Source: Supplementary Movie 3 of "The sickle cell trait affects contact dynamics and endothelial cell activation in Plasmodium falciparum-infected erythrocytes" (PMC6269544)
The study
The authors perfuse infected red cells, with normal haemoglobin (HbAA) or from sickle cell trait carriers (HbAS), through a flow chamber over a confluent layer of human dermal microvascular endothelial cells, track single cells, and compare their motion with computer simulations.

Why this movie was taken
It is the example of an HbAS red cell carrying a trophozoite-stage parasite (FCR3 strain, 26 ± 6 h after invasion); companion movies show HbAA cells and the later schizont stage. Single-channel fluorescence, grey on black: SYBR Green labels DNA, here the parasite's, which lies off-centre in the red cell. The focal plane is at the top of the endothelial layer, so spot brightness reports the parasite's vertical position. The endothelium is not labelled. Wall shear stress 0.03 Pa. The methods give 0.033 s between frames, 40× objective; no clock is printed. Scale bar 20 µm. The flow direction and which spot was tracked are not stated.

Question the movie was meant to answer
How does an infected HbAS red cell at the trophozoite stage move over the endothelial layer under flow, and how do its speed and brightness vary with time?

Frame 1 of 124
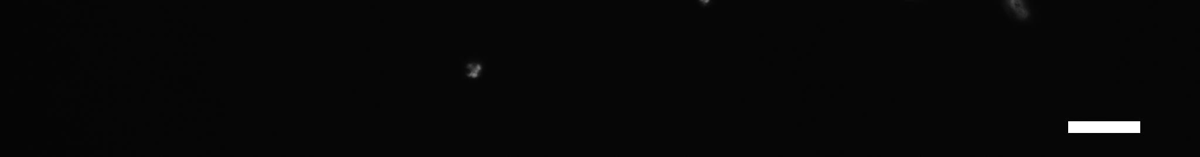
A red cell from a sickle-trait carrier is moving, or poised to move, over living microvascular endothelium, with the trophozoite inside it as the only labelled part. From other work, trophozoites export proteins that stiffen the host membrane and raise knobs carrying the adhesin PfEMP1, which binds endothelial receptors such as CD36 and ICAM-1. These bonds form and break under flow, so infected cells can roll, flip or arrest, and those that hold on in small vessels escape clearance by the spleen. HbAS cells infected with this FCR3 strain carry fewer, enlarged knobs, about 3 per µm² against 14 in HbAA cells [PMC6692299], and HbAS cells display less PfEMP1 [PMC8527989], so their grip is expected to be weaker and less even. The experiment tests that grip at a shear stress below the 0.1 to 0.6 Pa usual in veins [PMC7066226]: speed reports how well the bonds resist drag, and because the parasite sits off-centre, each turn of the cell should lift it out of focus and bring it back.

In this frame one parasite is compact, about 4 µm across, with bright lobes around dimmer gaps, possibly nucleus and stained cytoplasm around the food vacuole. Its resolved detail puts it near the focal plane, so probably on the endothelium-facing side of its cell. Two other signals lie at the field's edge, one elongated and blurred. A single frame cannot show whether any of these cells is attached or moving.

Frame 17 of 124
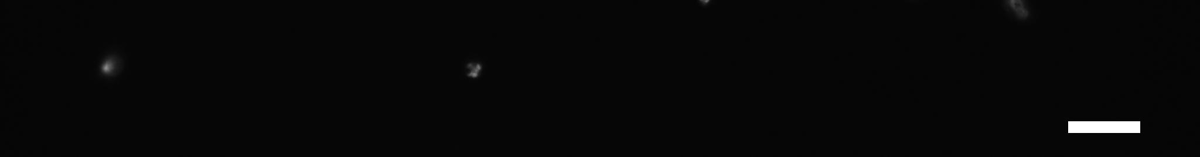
A second infected cell has entered and is travelling quickly over the endothelium, while the parasite seen earlier does not move or turn, so its host cell is probably held by PfEMP1 bonds strong enough to resist the drag. That makes the newcomer the likely tracked cell, and fixes the flow direction as from its entry side toward the arrested cell. It covers roughly 2.5 to 3 µm per frame, about 80 to 100 µm/s at the stated interval, which is near what weak or no binding would allow for a cell close to the wall at this shear.

As it advances, its parasite changes from a faint, wide blur to a bright, compact spot within about five frames (0.17 s), so the parasite has come down toward the endothelial surface. A forward flip would probably do this, though the whole cell sinking could too; repeated dimming and brightening would favour flipping. The spot cut off at frame 14 is a split-frame artefact, not loss of the parasite.

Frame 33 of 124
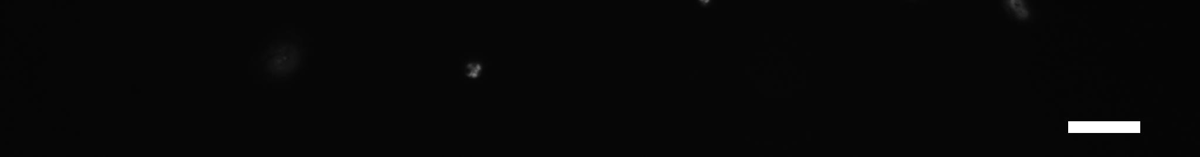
The tracked cell keeps moving and appears to be flipping: its parasite is now carried up from the endothelial surface, the reverse of its earlier descent. The parasite spreads and fades steadily from about frame 20 to a barely visible blur by frames 30 to 33, while the arrested cell's parasite stays sharp, so neither a focus shift nor bleaching explains the loss.

The parasite also speeds up as it rises, from about 70 µm/s when low to roughly 125 µm/s when high, although blur makes the later positions less certain. A forward-turning cell would do this, because its underside lags its centre and its top runs ahead. Lift of the whole cell into faster fluid remains possible; a renewed descent with slowing would favour flipping.

The cell travels about 49 µm in 0.53 s. If this was half a turn, rolling without slip would cover only about 12 µm, so the cell probably slips over the endothelium, with few or no lasting adhesin bonds.

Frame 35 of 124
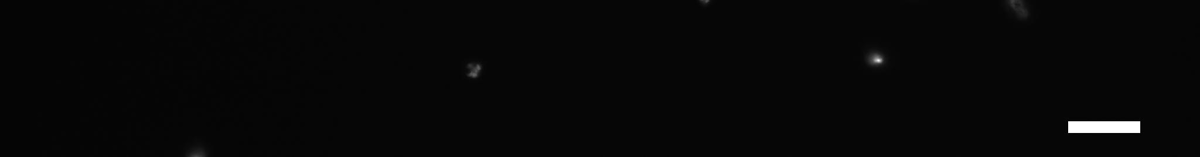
The infected cell seen as a blur is still sliding quickly over the endothelium with its parasite held high. From frame 33 to 34 it advances about 3.3 µm (roughly 100 µm/s), slightly slower than at its fastest, and its signal brightens a little from frame 32 to 34. That may be the first sign of the parasite turning back toward the endothelial surface, but the change is too small to call a descent yet.

At frame 35 that blur is gone, while a bright, low-lying parasite appears about 160 µm downstream and another at the field's edge. One frame of travel would need nearly 5 mm/s, far beyond a near-wall cell at this shear, so neither shear nor loss of adhesion can explain it. Frame 35 is best read as an image out of sequence, and it says nothing about this cell's speed or turning at this moment.

The arrested cell keeps its place and orientation, so whichever moment the image comes from, its bonds are holding. The displaced parasite's sharp core with a trailing haze suggests that only part of it lies near the endothelial surface.

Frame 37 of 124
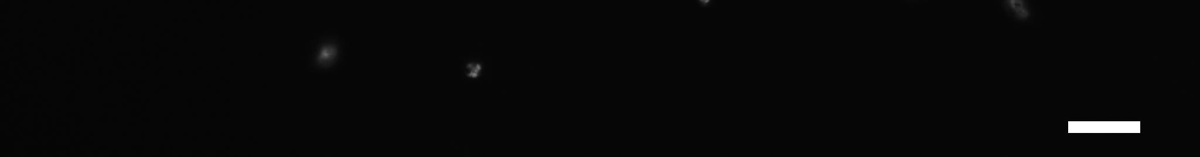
The tracked cell is still sliding over the endothelium, and its parasite is probably starting down toward the surface again. In frame 36 the parasite is in its original lane, about 6 µm beyond its frame 34 position, as two intervals of steady travel predict. By frame 37 its blur has tightened around a brighter core.

Between frames 36 and 37 the parasite advances about 3 µm (roughly 90 µm/s), slower than the 100 to 125 µm/s estimated while it was high. Descent with slowing is what a forward flip predicts as the parasite swings toward the lagging underside. That favours flipping, but a few steps on a blurred spot are weak evidence, and the whole cell sinking into slower fluid would look similar. The arrested cell has not moved or turned, so its bonds still hold.

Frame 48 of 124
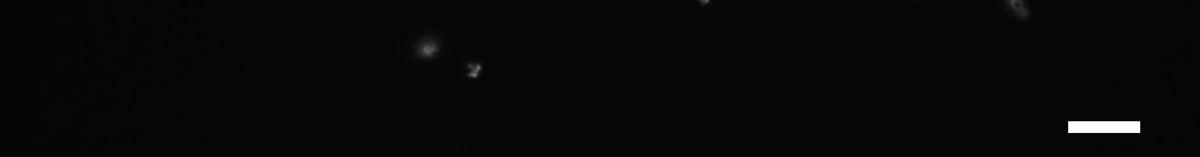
The tracked cell completes its second swing of the parasite down to the endothelial surface, then carries it up again, so flipping is now the better explanation. Its parasite tightens to an intense, compact spot by frames 43 and 44, then spreads and dims by 48. The two low points are about 25 frames (0.8 s) apart.

The parasite slows as predicted, from about 80 µm/s while descending to about 70 µm/s at its lowest, and still averages only about 75 µm/s as it begins to rise. At frame 43 its trailing part is sharp; one frame later a leading lobe sharpens too, as a forward turn would produce.

The cell advances roughly 70 µm per apparent turn, against about 25 µm for rolling without slip, so any adhesin bonds are probably too few or brief to stop sliding. Frames 41 and 46 appear out of sequence, so their distant blurs are not part of this path. The arrested cell remains fixed.

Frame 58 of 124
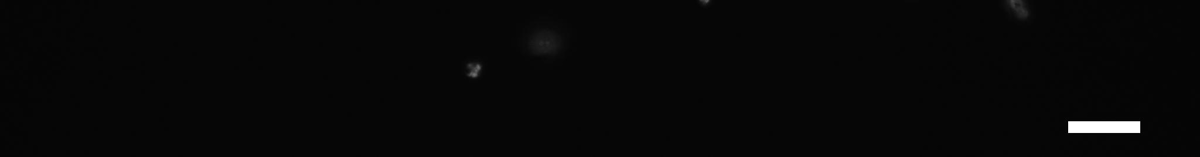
The tracked cell carries its parasite up to the far side again and slides past the arrested cell without stalling. The parasite spreads from a bright core at frame 48 to a pale disc by 50 and is faintest around 51 to 53, while it speeds up from about 90 to 105 µm/s. This second rise with acceleration supports forward flipping over one-off lift of the whole cell. By 55 to 58 it slows slightly, to about 95 µm/s, and looks marginally brighter, perhaps the start of descent, though both changes are close to measurement error.

As it passes, the parasite lies only about 8 µm to the side of the arrested one, close to one red cell diameter, and its path shifts about 2 µm away. A brush between the cells or flow diverted around the obstacle could cause this, as could a tilted flipping axis. The arrested cell neither turns nor slips, so its probable PfEMP1 bonds withstand the close pass.

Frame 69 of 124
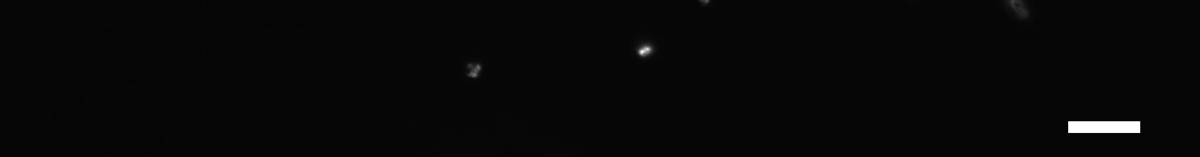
The tracked cell swings its parasite down to the endothelial surface for a third time and keeps sliding past the arrested cell. The parasite stays a diffuse disc to about frame 60, begins tightening by 62 and 63, and is a bright, compact spot by 65. Its speed falls alongside, from about 95 µm/s to 65 and then roughly 62 µm/s, as expected when it reaches the lagging underside. Its trailing part sharpens first and a leading lobe follows by 69, repeating the order of the previous turn.

Low points now recur about every 25 frames (0.8 s), so steady flipping driven by shear is much likelier than chance bobbing of the whole cell. The slowing needs no adhesion: rotation alone predicts it, although brief bonds could add drag.

During descent the parasite drifts about 2 µm sideways, back toward its earlier lane. A lasting knock from the arrested cell is therefore less likely than a tilted flipping axis or flow rejoining behind the obstacle.

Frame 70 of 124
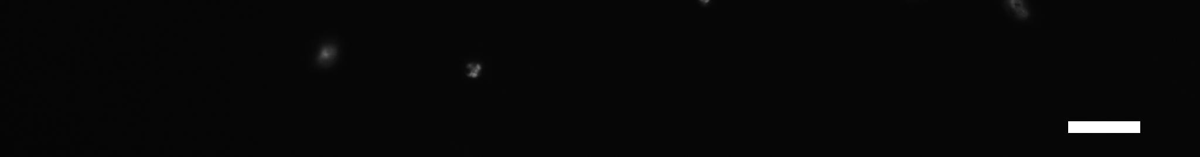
The system shows no new behaviour here: the tracked cell did not move from one side of the arrested cell to the other. Its bright, two-lobed parasite is gone from the downstream position, and a blurred parasite with a brighter core lies about 88 µm upstream, before the arrested cell. Covering that in one interval would need about 2.7 mm/s against the flow, which neither shear nor adhesion could produce.

The image is an exact repeat of frame 37, so the blurred parasite is the tracked cell itself at the start of its second descent, not a second infected cell following the same lane.

The arrested cell's unchanged place and orientation in this image therefore belong to that earlier moment and give no new evidence about its bonds. Whether the third low point ends in another rise needs the next in-sequence frames.

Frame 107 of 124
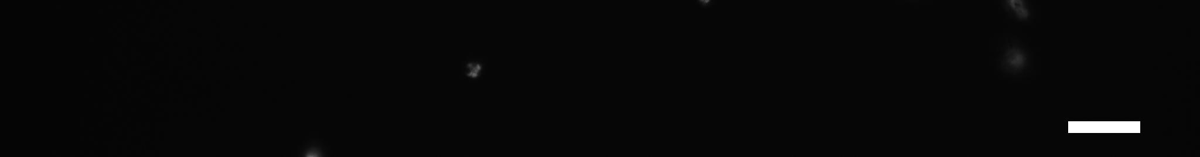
The tracked cell turns its parasite up, down to the endothelial surface for a fourth time, and up again, sliding on without stopping. After the third low point the parasite spreads into a faint disc by about frames 80 to 82 while speeding up from about 70 to roughly 105 µm/s. It tightens to a sharp two-lobed spot around frames 91 to 94, slowing to about 60 µm/s. Its trailing lobe is brighter at 91 and its leading lobe from 92, the order a forward turn gives. It is faintest again near 102 and 103, at roughly 105 µm/s, and by 107 is brightening and slowing to about 90 µm/s, so it is already coming down.

This low point follows the third by about 24 frames (0.8 s), and the advance between them is about 62 µm, slightly less than the roughly 70 µm of earlier turns. At its last height the parasite also sways about 1.5 µm sideways, opposite to the sway beside the arrested cell, so a fixed tilt of the flipping axis does not explain both.

The bright image at frame 35 repeats frame 94, so it was this low point shown early. Frames 72, 73, 81 and 93, and much of 78, 85 and 88 to 90, repeat earlier moments, so they show no jumps of the cell.

A second moving infected cell enters at the field's edge near frame 74 and travels about 84 µm by 107. It keeps to roughly 70 to 83 µm/s until about frame 103, then slows to about 65, without the tracked cell's large speed swing. It may be turning differently, but only its margin is in view. The arrested cell holds its place and orientation.

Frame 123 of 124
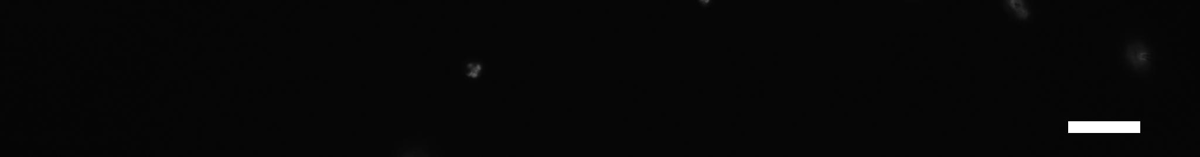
The tracked cell turns its parasite down to the endothelial surface for a fifth time and up again, completing another apparent flip without stopping. The parasite tightens from a blur into two sharp lobes around frames 113 to 118, then becomes a faint, wide disc by 123. Its trailing lobe sharpens first and its leading lobe stays bright last, again as in a forward turn.

This low point comes about 24 frames (0.8 s) after the fourth, so the rhythm of turning is unchanged. Advance remains about 62 µm per turn, so the cell still mainly slides. Speed falls from about 85 to 54 µm/s at the bottom, then recovers to perhaps 65–70. The minimum is the lowest so far: earlier low points ran at about 70, 72, 63 and 61 µm/s. Brief adhesin bonds could add drag, but so could the cell settling closer to the endothelium.

The second infected cell at the edge still moves downstream at about 65 µm/s, slower than when it entered, before its signal fades at the border. The arrested cell neither slips nor turns, so adhesion differs widely between infected cells here.

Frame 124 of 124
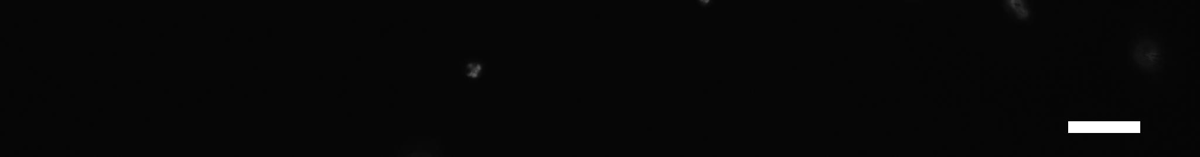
The tracked cell continues its forward flip, carrying its parasite further from the endothelial surface while still sliding downstream. The parasite's DNA signal spreads and dims again between the last two frames, extending the rise that began after the low point near frames 113 to 118. The parasite moves about 2.5 µm, or roughly 75 µm/s, which fits the recovery from its slowest phase, though one step on a blurred disc cannot show acceleration. The arrested cell neither moves nor turns.

Over the whole movie the tracked cell shows five low points, spaced at about 24 frames (0.8 s), with slowing when the parasite is low and no stop. Shear-driven flipping with much slip explains this, and any PfEMP1 bonds are probably brief. That cannot be put down to the altered HbAS knobs: without HbAA cells here, the effect of the trait cannot be judged. The arrested cell shows that firm binding is probably still possible in this sample.

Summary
An infected red cell near the endothelium is dragged and turned by shear, while parasite-exported PfEMP1 can, from other work, bind endothelial receptors and resist. With the parasite off-centre, its brightness follows the cell's rotation. Over about 4.1 s, the tracked HbAS cell entered near frame 7 (0.2 s) and slid across the field, apparently flipping forward without stopping. Its parasite came down five times, near 0.6, 1.4, 2.2, 3.0 and 3.8 s, each time with its trailing lobe sharpening before its leading lobe. Each turn took about 0.8 s and carried the cell about 74, 70, 62 and 62 µm in succession, against about 25 µm for rolling without slip, so lasting bonds are unlikely. A neighbouring parasite stayed fixed throughout, so its host cell is probably held by bonds. A second moving cell, only partly in view, entered near 2.4 s and ran at about 65 to 83 µm/s before fading at the edge.

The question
The tracked cell flips and slides, averaging about 82 µm/s. Its speed and brightness vary together in opposite directions (correlation about −0.9 between speed and log brightness): it travels at about 54 to 72 µm/s when the parasite is low and bright, and about 100 to 120 µm/s when it is high and dim, although blur weakens the fastest values. Frames 17 to 33, 43 to 53, 62 to 71, 79 to 107 and 113 to 124 show this. The movie answers clearly that both vary repeatedly, but only partly how the cell moves: the membrane is unlabelled, so flipping is inferred. A companion phase-contrast movie of an HbAA trophozoite cell supports it, showing the disc alternately face-on and edge-on as it travels. Frames 14, 31, 35, 41, 46, 70, 72, 73, 78, 81, 85, 88 to 90 and 93 wholly or partly repeat other moments, so the apparent jumps in them are not cell behaviour. One cell cannot represent HbAS trophozoites or show what the trait changes.

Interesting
The flip period resembles free tumbling. At a watery viscosity, this stress gives about 30 to 40 per second of shear, and a stiff, thick disc would turn in roughly 0.6 to 0.8 s. The speed is also far above the under 1 µm/s of infected cells rolling on CD36-expressing cells [PMC7066226]. The host cell may therefore be stiffened and nearly unbound. This need not reflect sickle trait: the HbAA trophozoite cell in a companion movie averaged about 77 µm/s and turned every 0.66 s. Moderately sure; vary the shear, label the membrane and block CD36 and ICAM-1 in both genotypes.

The slowest speed falls over successive low points, from about 70 to 54 µm/s, and the low parasite becomes more compact and brighter. The companion HbAA cell slowed in the same way (about 82 to 51 µm/s), while a second HbAS cell did not slow steadily. Settling closer to the endothelium, brief bonds, or a slope in the layer could each do this; it is not specific to sickle trait. Low confidence on cause; track many cells over receptor-blocked endothelium while measuring cell height.

Firm arrest and sliding coexist. The arrested parasite held its place and orientation during a pass about 8 µm away, and two signals at the edge also stayed put. Host cells may differ in knobs or PfEMP1, or the endothelium in receptors. The difference is clear, its cause is not; stain PfEMP1 and receptors after tracking, and attempt detachment with blocking antibodies.

